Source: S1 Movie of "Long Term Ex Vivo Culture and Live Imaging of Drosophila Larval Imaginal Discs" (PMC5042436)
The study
The authors work out a medium (Schneider's with serum, fly extract and a high insulin concentration) for keeping Drosophila larval imaginal discs outside the animal, and use confocal time-lapse to test how cells in the cultured wing, eye and antennal discs behave.

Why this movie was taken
It follows a young wing disc, dissected from a mid-second-instar larva with its trachea attached, held in low-gelling agarose and cultured at 25°C for about 16.5 h, a time in which a larva would reach early-mid third instar. Green is Sqh-mCherry, the non-muscle myosin light chain Spaghetti squash fused to mCherry. White is nuclear GFP driven by ap-Gal4 (ap>GFP.nls), which marks the dorsal compartment. Left panel: green alone; right panel: the same field with white added. Images come from confocal z-stacks; the clock reads h:min:s and the 65 frames are roughly 15 min apart. Scale bar 30 µm.

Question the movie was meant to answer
How are myosin and the dorsal marker distributed in a cultured wing disc, and does either change over time, and if so where and when?

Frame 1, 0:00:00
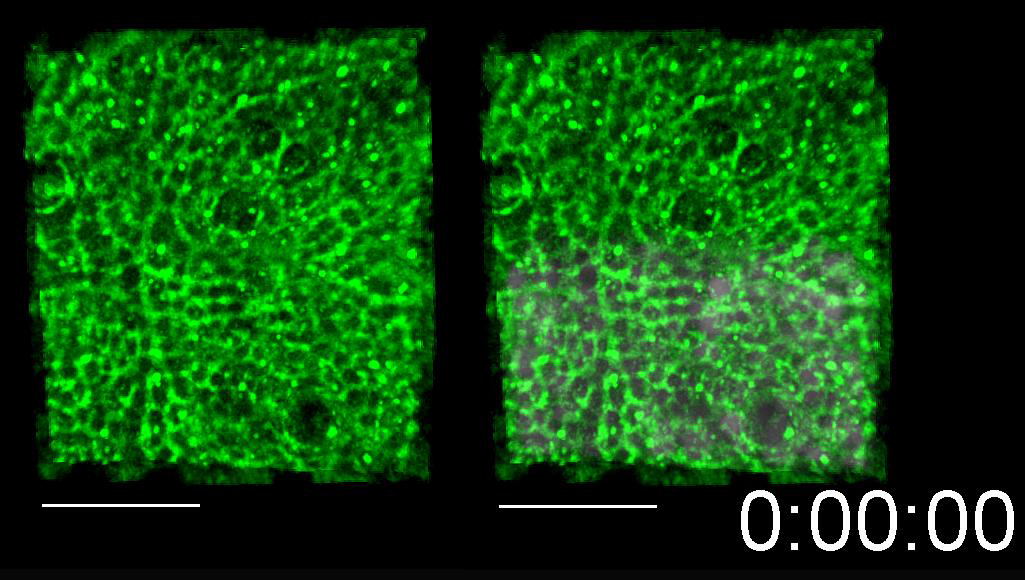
The wing disc is an epithelial sac: a disc-proper layer that will build much of the wing and thorax, covered by a thinner peripodial layer. Its cells are joined near their apices, where non-muscle myosin II pulls on actin to set junction tension and cell shape; Sqh-mCherry reports where that motor sits. Apterous, a selector transcription factor switched on during the second instar, gives cells dorsal identity. In older discs, signalling between dorsal and ventral cells activates Notch at their interface, and actomyosin enriched there helps keep the two populations from mixing. The culture therefore tests whether a young disc can continue this patterning outside the larva.

At the start, the dorsal compartment is already specified: ap>GFP fills nuclei across roughly half the tissue, unevenly, and ends at a somewhat ragged front against unmarked, presumably ventral, cells. Myosin outlines small cells in a mesh on both sides, with scattered bright puncta and some short aligned segments inside the dorsal territory, but no continuous cable follows the GFP edge. The few large, rounded profiles could be cells rounding for mitosis or peripodial cells, since the stack may merge layers. Because GFP lags and outlasts Gal4 activity, its edge only approximates the current ap boundary.

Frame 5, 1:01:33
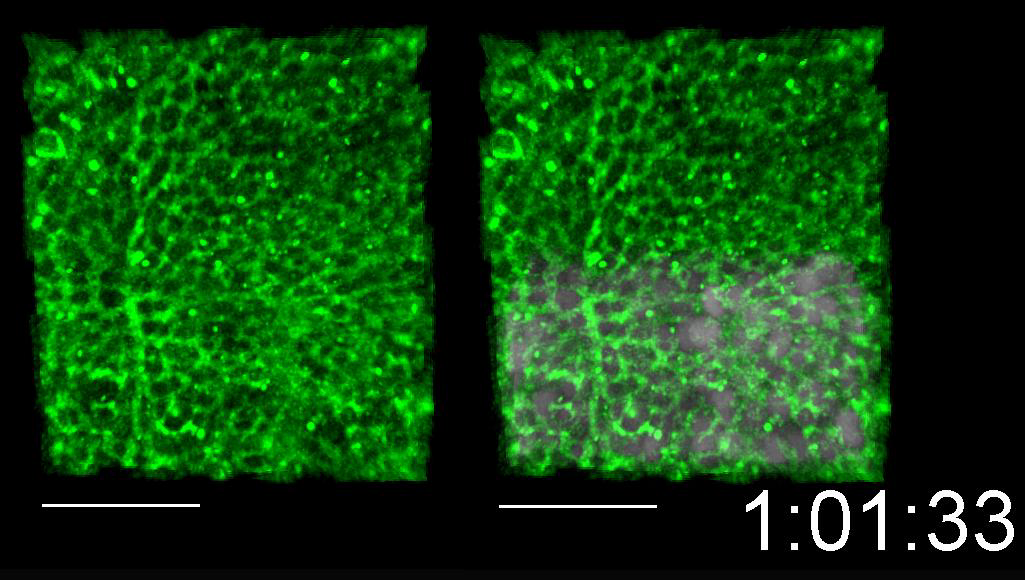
Myosin is now organised mainly along a line that crosses the dorsal-ventral interface instead of following it. Short aligned segments were already there at the start. Over the hour they sharpen into a nearly continuous Sqh-mCherry line through the dorsal territory, which extends with a bend into the unmarked tissue, with cells lined up beside it. In older wing discs actomyosin is enriched at the anterior-posterior compartment boundary, so this may be an early version, but without a posterior marker a fold or a change in the depth sampled remains possible.

The large rounded profiles are short-lived: the initial ones are gone by the next time point, and another appears beside the GFP edge at 0:46 and is gone by 1:01. That favours mitotic rounding over stable peripodial cells, suggesting the cultured disc is still proliferating, though I cannot resolve daughters.

The ap>GFP front holds its position without a myosin cable. Some large nuclei in the dorsal territory now stand out more, perhaps from GFP accumulation or a different layer.

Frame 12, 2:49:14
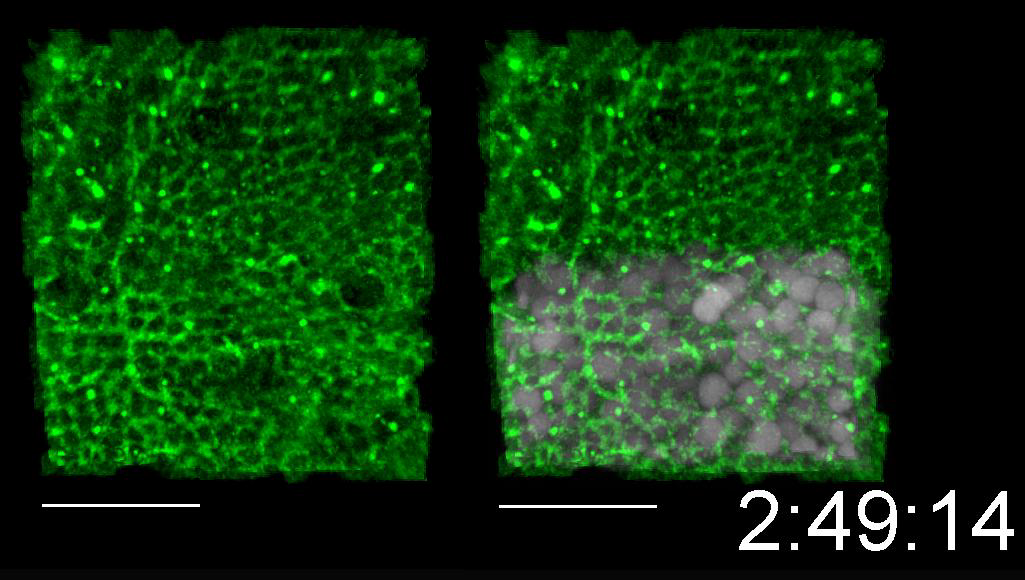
The disc cells are dividing, and division now explains the rounded profiles better than peripodial cells do. At 1:16 several cells round up at once to about 9 µm, with a cortical myosin rim; beside the GFP edge, two show GFP filling much of the enlarged profile, as expected when the nuclear envelope breaks down and nuclear GFP spreads. All are gone by 1:32, and where a ventral cell next to the front had rounded, a short, bright Sqh-mCherry bar now lies across the site, probably its contractile ring. Two other ventral cells that round at 2:33 are likewise replaced by bars at 2:49.

The myosin line crossing the interface persists through this remodelling, but its dorsal part becomes less continuous and more ladder-like. Transverse junctions form rows perpendicular to it: one already runs beneath the rounded dorsal cells at 1:16, and by 2:33–2:49 a ladder of rows lies about 7–16 µm inside the GFP front. These rows could be early organisation near the true dorsal-ventral border if GFP outlasts ap activity, or just local cell packing.

The ap>GFP front stays put while dorsal nuclei become brighter and better resolved, probably through continued GFP accumulation, though a change in depth could contribute.

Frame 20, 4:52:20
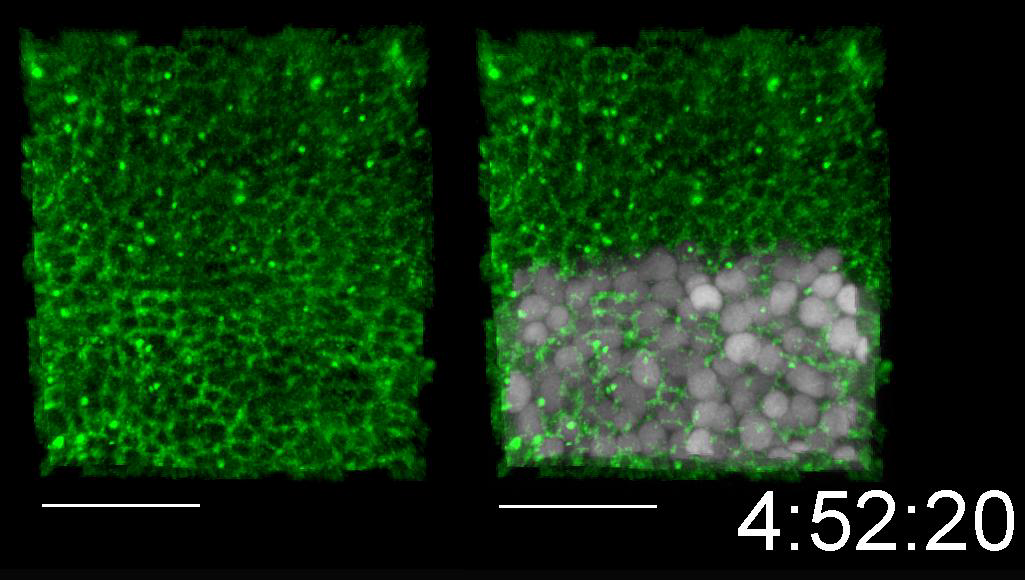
The disc keeps a trace of the myosin line that crosses the dorsal-ventral interface, but the line is breaking up, while the rows parallel to the interface become the clearer pattern. The ventral stretch is reduced by 4:06 to bright segments, and by 4:52 no single unbroken Sqh-mCherry line is left. The remaining segments still lie in file where the line was and drift with the surrounding mesh, so the alignment belongs to the tissue. That keeps an early anterior-posterior alignment possible, although a shallow fold would also travel with the cells. The whole mesh has dimmed by more than a third since the start, so bleaching or depth probably explains part of the weakening.

The dorsal rows keep their ladder of small, boxy cells despite nearby division: a large cell with a myosin rim rounds beside them at 3:35 and is gone by 3:50, and another rounded profile interrupts them at 4:21. The nearest clear row lies about 7 µm inside the GFP front. Besides GFP perdurance, nuclei sitting below the apical junctions in tilted cells could create this offset.

Dorsal nuclei brighten further, unevenly, probably as GFP accumulates, but the front barely moves.

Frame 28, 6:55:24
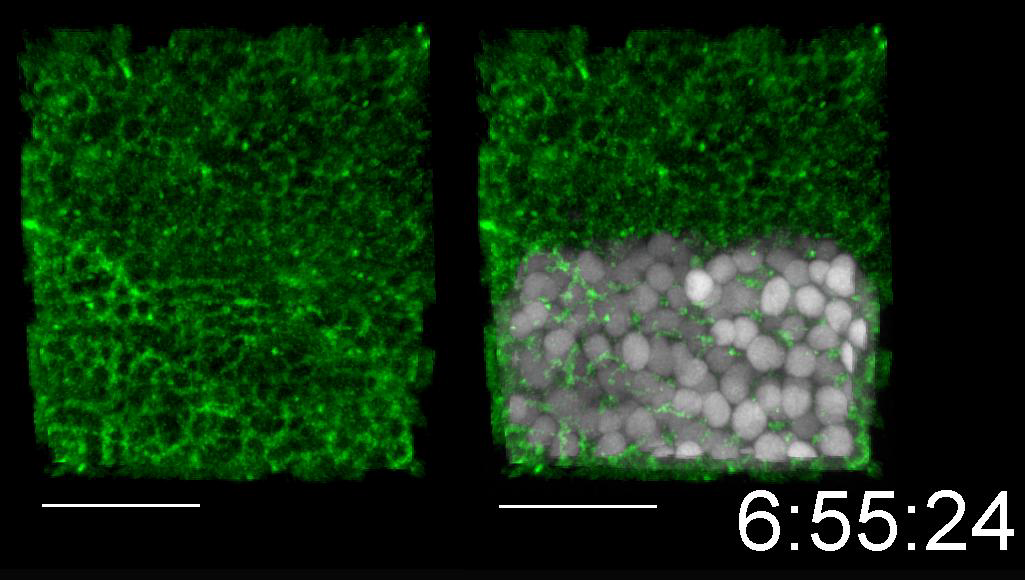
The disc keeps dividing without losing its dorsal-ventral partition. A ventral cell rounds up at 5:07 and is replaced at 5:23 by a bright Sqh-mCherry crescent, which shrinks to a compact spot that lasts to about 6:09; this is the order expected of a contractile ring closing to a midbody. In the dorsal territory, two cells round up with myosin rims at 5:38 and are gone by 5:53. Two small ap>GFP nuclei stand out at 6:09 and touch by 6:24, possibly daughters, though I cannot trace their parent. The front barely moves, and one very bright nucleus just behind it keeps its place throughout, so there is little local rearrangement.

Myosin still fails to trace the GFP front. The dorsal rows parallel to it become more line-like from 5:38 and persist as fine, broken lines at 6:55, about 6.5 and 10 µm inside it, making chance packing less likely, but not yet showing a boundary cable. The older crossing line now survives mainly as a file of aligned junctions on the dorsal side. Elsewhere the mesh becomes blurrier and many bright puncta disappear; shifting depth could contribute.

Ventral bars at 6:09 and 6:40 last at least 15 minutes, so such bars can be late rings, midbodies or junctions as well as actively constricting rings.

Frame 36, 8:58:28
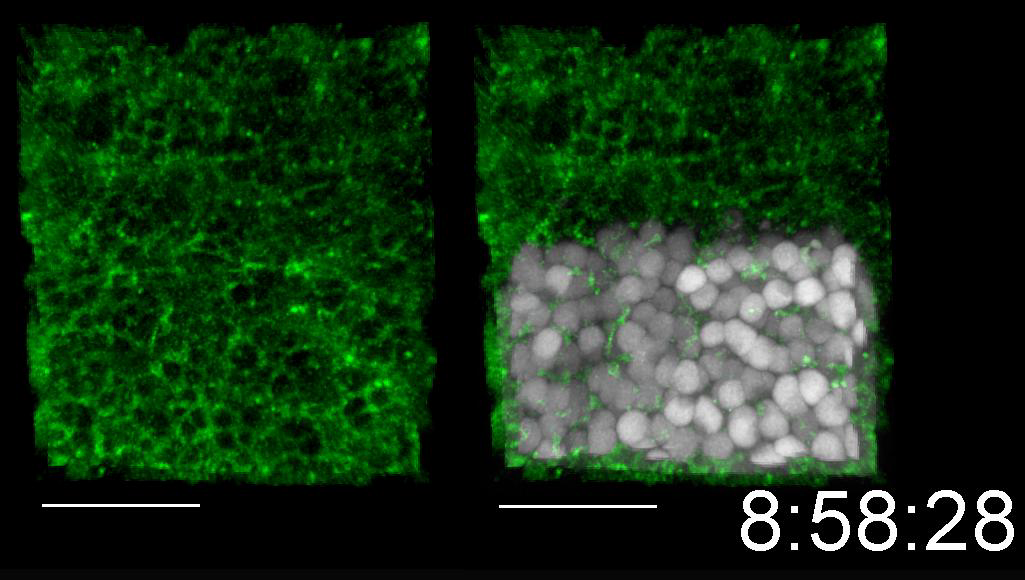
The dorsal cells keep their identity while a myosin alignment parallel to the dorsal-ventral interface persists and lies nearer the front. The two or three rows visible at 7:10 coarsen around 7:41–7:56, but the alignment is not lost: at 8:12–8:28 Sqh-mCherry segments form a broken line across much of the field, and at 8:58 segments remain on the same course, including a bright cluster that lasts about an hour. The line now lies about 5 µm inside the ap>GFP front, compared with 6.5 µm two hours before. Because it is a lasting feature of the tissue, chance alignment becomes less likely, although only a specific marker could make it the boundary. A second, shorter transverse line appears in the ventral tissue at 7:56–8:12, so the alignment is not unique to the interface. The file of junctions that crosses the interface still stands out on the dorsal side.

Dorsal nuclei appear brighter and more crowded, probably through GFP accumulation plus proliferation. The two touching nuclei stay adjacent for two hours, which fits sisters but does not prove it, and by 8:58 they form a short chain with neighbours. The front shifts slightly ventrally, but the bright nucleus behind it drifts the same way, so mostly the tissue moved. A few faint nuclei at the edge may be newly detectable cells rather than ventral cells changing fate.

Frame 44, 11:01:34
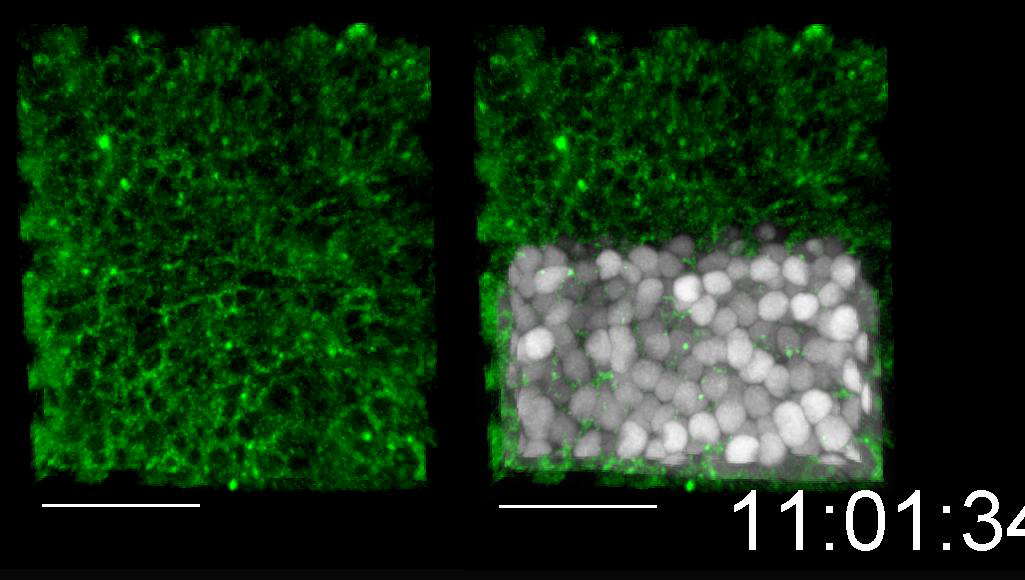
The dorsal tissue joins its aligned junctional myosin into a longer line that approaches the dorsal-ventral interface. By 9:29 Sqh-mCherry segments already link into a gently curved line about 25 µm long, and from 10:00 to 10:15 this reaches roughly 30 µm, about 4 µm inside the ap>GFP front, or within the first nuclear row. It weakens at 10:30, and by 11:01 the alignment is divided between this front strand and a curved one some 9 µm inside. The same pattern has been traceable for hours, so this is strengthening of a persistent alignment rather than a new start. Its approach also has a simple mechanical component: the myosin mesh moves ventrally relative to the dorsal nuclei, as tilting cells or sliding between apical and nuclear levels would produce. The GFP front itself remains uncabled.

Dorsal identity is stable: the bright nucleus behind the front and most members of the nuclear chain stay in place, with only local shifts in spacing, and the few faint nuclei at the edge do not spread into the ventral side.

In the ventral tissue, a short myosin bar at 10:46 becomes a compact spot by 11:01, possibly a cytokinetic ring closing, though I cannot see its daughters.

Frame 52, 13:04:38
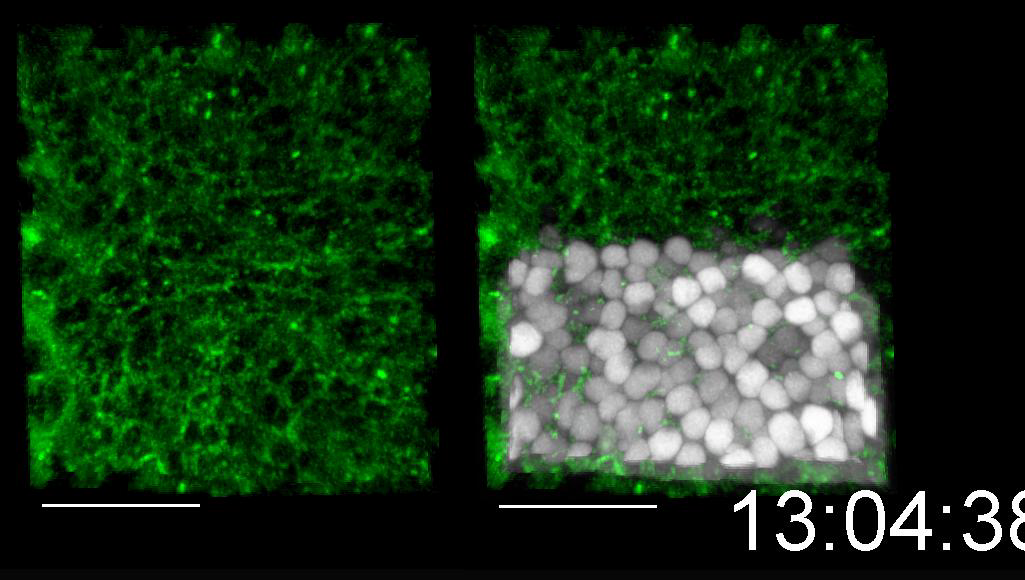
The disc is organising junctional myosin as a band beside the dorsal-ventral interface rather than as one cable. Two broken strands now run parallel to the front, one about 2–3 µm and the other 7–8 µm inside it, and they take turns at being the clearer: the deeper one at 11:16–11:47 and again at 12:49, the outer one at 12:03 and 13:04. The band therefore persists while the emphasis moves between neighbouring junction rows, with shorter segments also on the ventral side. It could reflect tension along the interface, or cells elongating parallel to it; changing depth could still sharpen or hide either strand.

The front nuclei settle into a more even row without advancing, and the bright nucleus behind them keeps its neighbour, so dorsal identity holds. That tidier edge may reflect straightening or just nuclear repositioning.

The ventral myosin spot persists at 11:16, so a midbody remnant now fits better than a closing ring. Two compact spots near the front at 12:18 are gone by 12:49; they could be cytokinetic, but no daughters are traceable.

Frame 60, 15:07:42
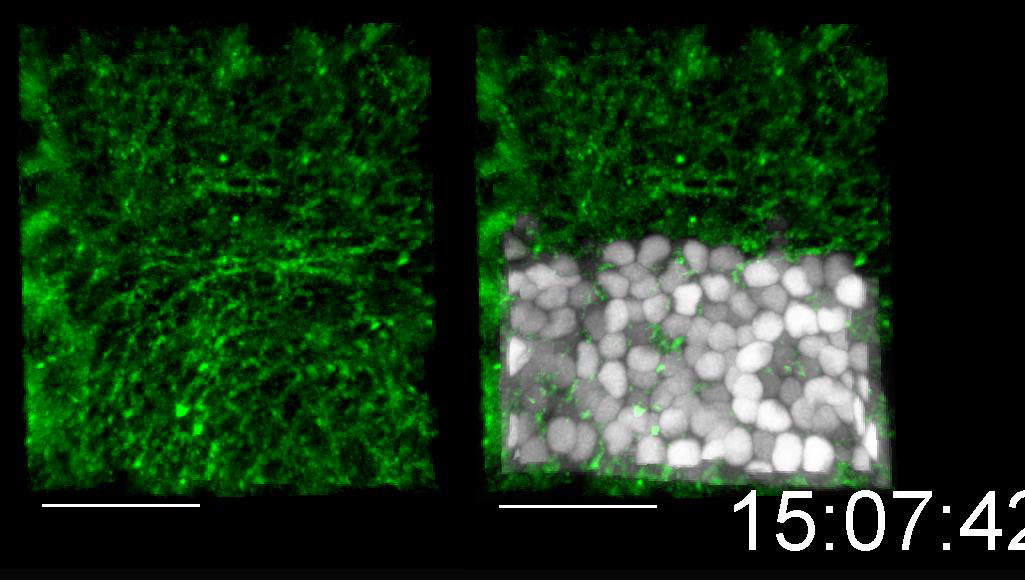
The disc is concentrating junctional myosin into a longer, more continuous line along the dorsal-ventral interface. The change begins at 13:20–13:35, when the outer strand links into a nearly continuous stretch of almost 40 µm, about 2–2.5 µm inside the ap>GFP front, while the deeper strand fades. After a brief break at 13:50 it extends from 14:06, and by 14:52 to 15:07 Sqh-mCherry forms a gently bowed line, more than 40 µm long and doubled in places, within the first nuclear row. Total myosin signal has hardly changed for hours, so this is local redistribution or better alignment rather than a general rise. In other work, myosin II and F-actin rise transiently at this boundary in early third instar, dependent on Notch [PMC4995041], the stage this disc would be approaching, so this is probably early cable assembly, although changing depth could still contribute.

The alignment is not confined to the interface. Dorsal segments curve away from it in arcs, and a short double row lies about 12 µm into the ventral tissue, so cells may be elongating under wider tension, or the tissue may be bending.

Dorsal identity holds: the front stays nearly fixed. Farther in, apparent gaps among bright nuclei contain dim ones, so they reflect lower GFP or greater depth rather than missing cells. Two bright myosin clumps there at 15:07 could be cytokinetic or debris.

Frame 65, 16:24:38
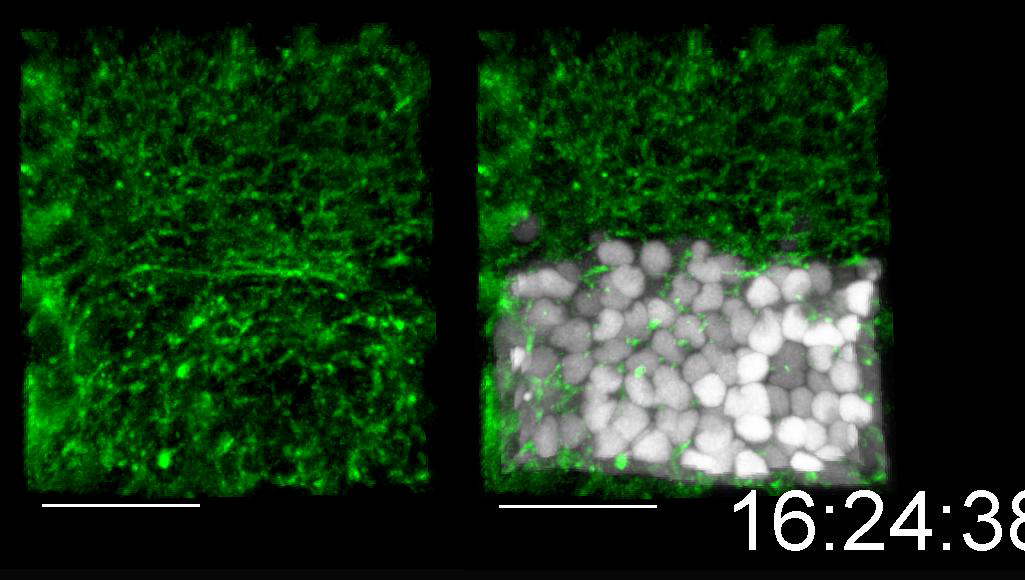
The disc finishes the culture by tightening its junctional myosin into a single fine line along the dorsal-ventral interface. The doubled strands persist through 15:38, then merge; by 16:24 Sqh-mCherry runs almost unbroken for about 44 µm, straighter than before, only 1.5–2.5 µm inside the ap>GFP front. The line has now lasted about three hours and is strongest in the last two time points, while the dorsal arcs break into puncta. A weaker ventral strand, about 12 µm beyond the front, loses its sharp doubled form but stays traceable to the end, so alignment favours the interface without being exclusive to it. Early boundary-cable assembly remains the best reading, although tension was not measured. Part of the line's closeness to the front comes from the myosin mesh shifting ventrally over the nuclei, as tilting cells would produce.

Dorsal identity stays confined: the front barely moves, and the isolated faint nucleus beyond it recruits no neighbours.

A bright, myosin-filled body about 5 µm wide appears in the dorsal tissue at 15:53, is a small ring at 16:09 and is gone by 16:24, close to where a similar small ring lay at 15:23. It is about half the width of the clearest early mitotic cells and shows no recognisable dividing nucleus, so a dying or extruding cell, or its fragment, fits at least as well as mitosis. Other compact myosin clumps remain ambiguous.

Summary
The wing disc epithelium divides into dorsal and ventral cell populations, with Apterous setting dorsal identity and junctional actomyosin shaping cells and, in older discs, helping keep the populations apart. Here the dorsal territory already exists at 0:00: ap>GFP marks one side, while Sqh-mCherry outlines cells on both. Over 16.5 h dorsal nuclear signal rises about threefold, levelling off near 13:50 as the display approaches saturation, but the front stays within about 4 µm, so identity stays confined.

Myosin changes far more. A line crossing the interface is sharp by 1:01, breaks up by 4:52 and survives as a drifting file of junctions, mainly dorsal, to about 9:00. Rows parallel to the interface are visible from 1:16. One broken line among them can be followed, with brief weak spells, from about 7 µm inside the GFP front (2:49–4:52) to 5 µm (8:58), 4 µm (10:15) and about 2 µm (from 13:20). It links up at 13:20–13:35, and by 16:24 is a fine line about 44 µm long, probably an early boundary cable. Cells meanwhile divide: they round with myosin rims and, at 1:32 and 5:23, bright bars or crescents replace them, as contractile rings would, although daughters were not traced.

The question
The movie answers this partly. The dorsal marker is clear: ap>GFP fills one compartment, its front is essentially fixed, and its signal rises with no evident spread into ventral tissue. Myosin starts as a junctional mesh with puncta and no cable at the GFP edge (0:00). Its overall signal halves by about 8:00, probably largely through bleaching or depth, then stays level. Against that level background myosin concentrates along the interface, most clearly from 13:20 to 16:24. What stays unresolved is how much the sharpness depends on sampled depth, whether the line sits exactly on the dorsal-ventral boundary, and whether it carries tension. The timing fits other work, in which myosin II and F-actin rise transiently at this boundary in early third instar, dependent on Notch [PMC4995041].

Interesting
First, the myosin line approaches the GFP front continuously, from about 7 to 2 µm. The myosin mesh as a whole also moves ventrally relative to the dorsal nuclei, by several micrometres after 4:52, so cell tilting or sliding between the apical and nuclear levels explains much of the approach without any change of cell fate. Confidence in the approach is high, in its cause moderate. Membrane-labelled cross-sections over time, with staining for Apterous and Notch targets, would test this.

Second, the line crossing the interface drifts with the cells, so it is a tissue feature and not a passing flicker. It could be an early anterior-posterior alignment or a shallow fold. In living larvae the engrailed edge is smooth from first instar, while the apterous edge is not smooth until third instar [PMC3473014], which makes an early anterior-posterior line plausible. I am confident that it lasts and weakens, but not why. An engrailed or hedgehog reporter and depth-resolved imaging would distinguish these.

Third, dim nuclei sit among bright dorsal ones at 13:04 and 16:24. Dorsal cells may differ in ap-Gal4 output or in GFP dilution by division, or these nuclei may lie deeper. Confidence in true differences is low. Three-dimensional nuclear tracking with a ubiquitous nuclear marker for normalization would test it.

